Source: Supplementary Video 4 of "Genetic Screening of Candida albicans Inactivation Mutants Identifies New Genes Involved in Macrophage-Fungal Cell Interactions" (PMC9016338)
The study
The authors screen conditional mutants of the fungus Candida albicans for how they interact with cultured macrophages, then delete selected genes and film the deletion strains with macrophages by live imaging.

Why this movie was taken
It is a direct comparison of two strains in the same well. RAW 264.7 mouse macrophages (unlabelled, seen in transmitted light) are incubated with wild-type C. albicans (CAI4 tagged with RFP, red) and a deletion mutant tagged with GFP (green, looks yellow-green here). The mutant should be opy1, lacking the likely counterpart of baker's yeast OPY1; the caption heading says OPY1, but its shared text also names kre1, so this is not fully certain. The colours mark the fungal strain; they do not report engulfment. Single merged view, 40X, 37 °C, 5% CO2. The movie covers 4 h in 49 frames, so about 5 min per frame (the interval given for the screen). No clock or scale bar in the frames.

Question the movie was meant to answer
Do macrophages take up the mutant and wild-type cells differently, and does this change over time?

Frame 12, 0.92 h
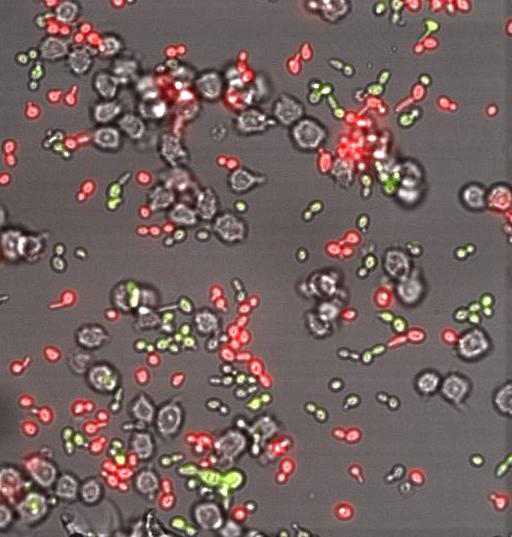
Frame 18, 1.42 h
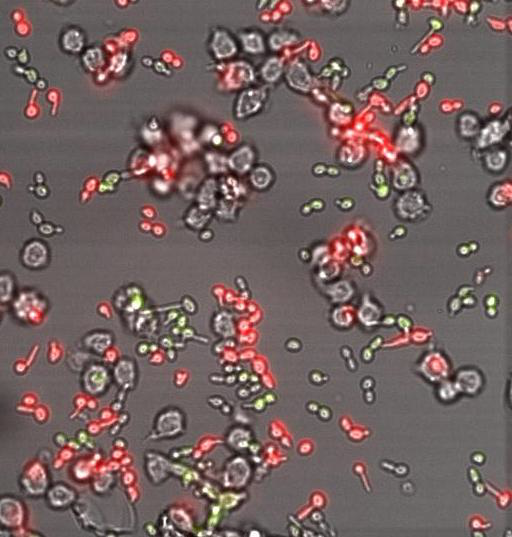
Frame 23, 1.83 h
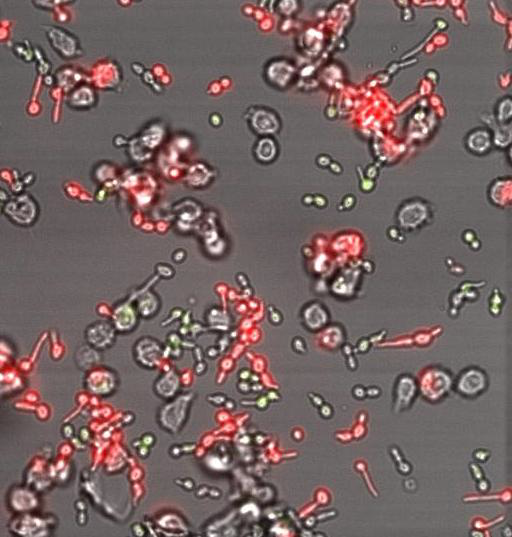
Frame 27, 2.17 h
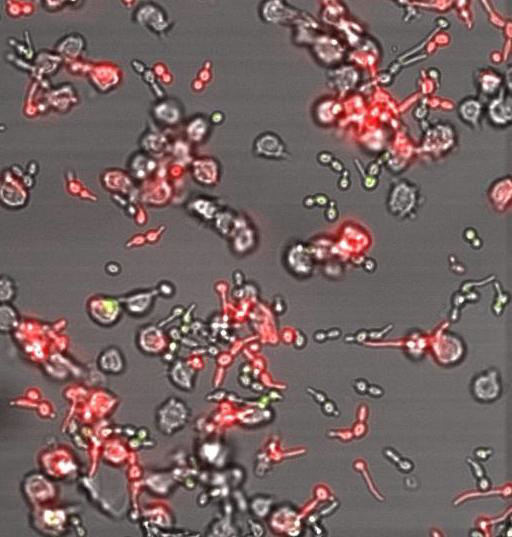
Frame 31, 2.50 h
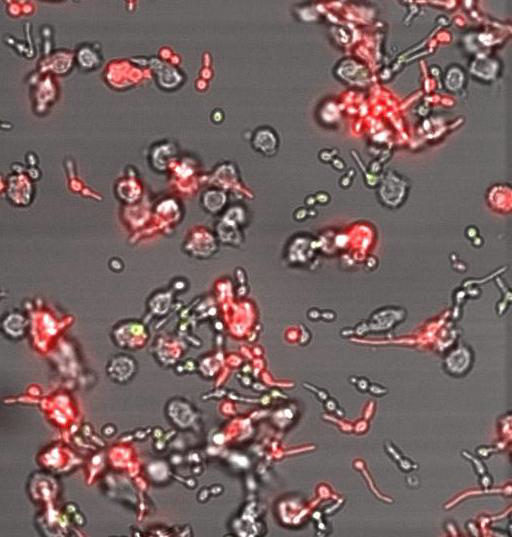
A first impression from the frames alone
Mutants stay uneaten for hours beside actively feeding macrophages. Seen: a mutant group in the left-centre lies against or next to macrophages from about 0.67 h to 4.00 h and stays mostly outside. The macrophage beside it took in a wild-type yeast in about 5 min near 1.92-2.08 h. A second mutant chain sits beside RFP-packed macrophages from roughly 2.2 h to 4.00 h and is also left outside. Inference: the mutant may be touched as often as wild type but convert contact into engulfment less often, a step that simple counts of loaded macrophages would miss. Other mutants in this movie were engulfed within 5-10 min, so any defect would be partial, or limited to clustered or elongating cells.

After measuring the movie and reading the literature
Uneaten mutant fungi beside feeding macrophages: cause untested
Two groups of mutant fungal cells mostly stay outside next to macrophages that take in normal fungi, but contact is on and off, four examples of normal fungi also waited about 30 to 50 minutes at macrophages before apparent uptake, and some mutants nearby were taken, so the movie cannot tell whether the mutant specifically fails at engulfment.

The decisive test is missing. Nobody has measured engulfment per contact minute, matched for prey shape and clumping, for this mutant. My two attempts failed: an automated tracker lost too many untouched cells, and a random montage was mostly not contacts. Contact in z cannot be checked in a single view, and I did not log contacts in replicate movies.

What is seen is narrower. Two of two mutant groups named by the first reader stay mostly outside to 4 h. In one shared clump, a macrophage takes the red wild-type yeast within about 5-10 min and leaves a mutant at its surface for roughly 20 min more.

Three things weaken the reading. Contact is on and off: most of the left-centre group is free for about 40 min, and only one end of the lower-left chain nears its macrophage. Three mutants in the same neighbourhood are taken: one clearly, one faint and probable, one filament probably in part. And wild type waits too: four hand-picked cases stay at macrophages for about 30-50 min, one of them on and off. In the control where both colours are wild type, green cells also remain outside near loaded macrophages, although true contact was not established there.

One comparison goes the other way. The wild-type waits ended in apparent uptake, at least partial, while most members of both mutant groups were still outside at the end. This keeps a real defect alive. These are examples chosen by eye, unmatched for shape, clump size and contact.

GFP fades while red grows, which exaggerates the contrast, but the groups can be followed in transmitted light. The tracker's early difference between red and non-red cells is also present in the wild-type control, so it says nothing about the strain.

The paper reports lower opy1 uptake in the first hour and plots equal or higher uptake later, although its abstract puts wild type higher up to 2 h. The upper row of Fig 4A looks like this field. It does not, in the passages read, separate contact from engulfment. PMC3305454 did so for other Candida mutants; its wild type was mostly engulfed within 15 min of contact, faster than the waits here.

I put ordinary incomplete phagocytosis at about 60%, a contact-to-engulfment defect at about 25%, and lack of true contact at about 15%. The staged idea is known; only its application to opy1 would be new, and it is untested.

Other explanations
1. opy1 lowers conversion of contact into engulfment, about 25%. For: the 1 shared-clump event; WT waits ended in uptake and the mutant groups mostly did not; the paper's lower first-hour uptake, with WT-GFP and WT-RFP alike in its control. Against: 3 mutant uptakes nearby (one clear, one probable, one partial); most of the cited interval (1.9-4 h) is where the paper plots mutant uptake equal to or above WT, although its abstract says WT stays higher up to 2 h.
2. Never in true contact in z, or too rarely touched, about 15% as the main cause. For: single view; only one end of the lower-left chain nears the macrophage. Against: the mixed clump is moved at the macrophage edge.
3. GFP fading hides engulfed mutants. A contributor to the impression of contrast, not a sole cause: a check for; against, the groups are seen outside in transmitted light.
4. Macrophage satiation. Fits the lower-left chain; against, that macrophage later drew in a WT chain.

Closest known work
Nearest opened: PMC3305454 (passages). Video microscopy of time from contact to engulfment: WT C. albicans 6.7 min on average, 95% within 15 min; glycosylation mutants and yeast-locked mutants (the latter in J774 cells) slower; hyphae over 20 um and side-on contacts slower. Same: the staged idea and the measurement. Differs: other mutants and macrophages. Note: the WT waits here (30-50 min) are longer than its 15 min, so WT in this movie is not typical of that assay or its contacts were not full contacts. PMC9016338 (source, opened): same movie and mutant; early uptake delay, contact not separated from engulfment. PMC9589029 (opened, no match for my words). PMC8053999, PMC3430864, PMC4238376: abstract openings only. Left as new: only a per-contact measurement for opy1, which this movie did not yield.

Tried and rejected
Automatic segmentation with one-step tracking: masks merge clumps with macrophages and 13-33% of untouched cells are lost in the main movie; the early red-over-non-red difference (0.33 vs 0.26) also appears in the WT/WT control (0.40 vs 0.27). Not used for or against. Random montage of 24 candidate contacts per strain: mostly not true contacts, several non-red picks were macrophage texture or debris; no rate taken. Stage drift: under 2 px between the sampled consecutive frames after the first few; large long-lag shifts are failed registrations. GFP dimming is real.

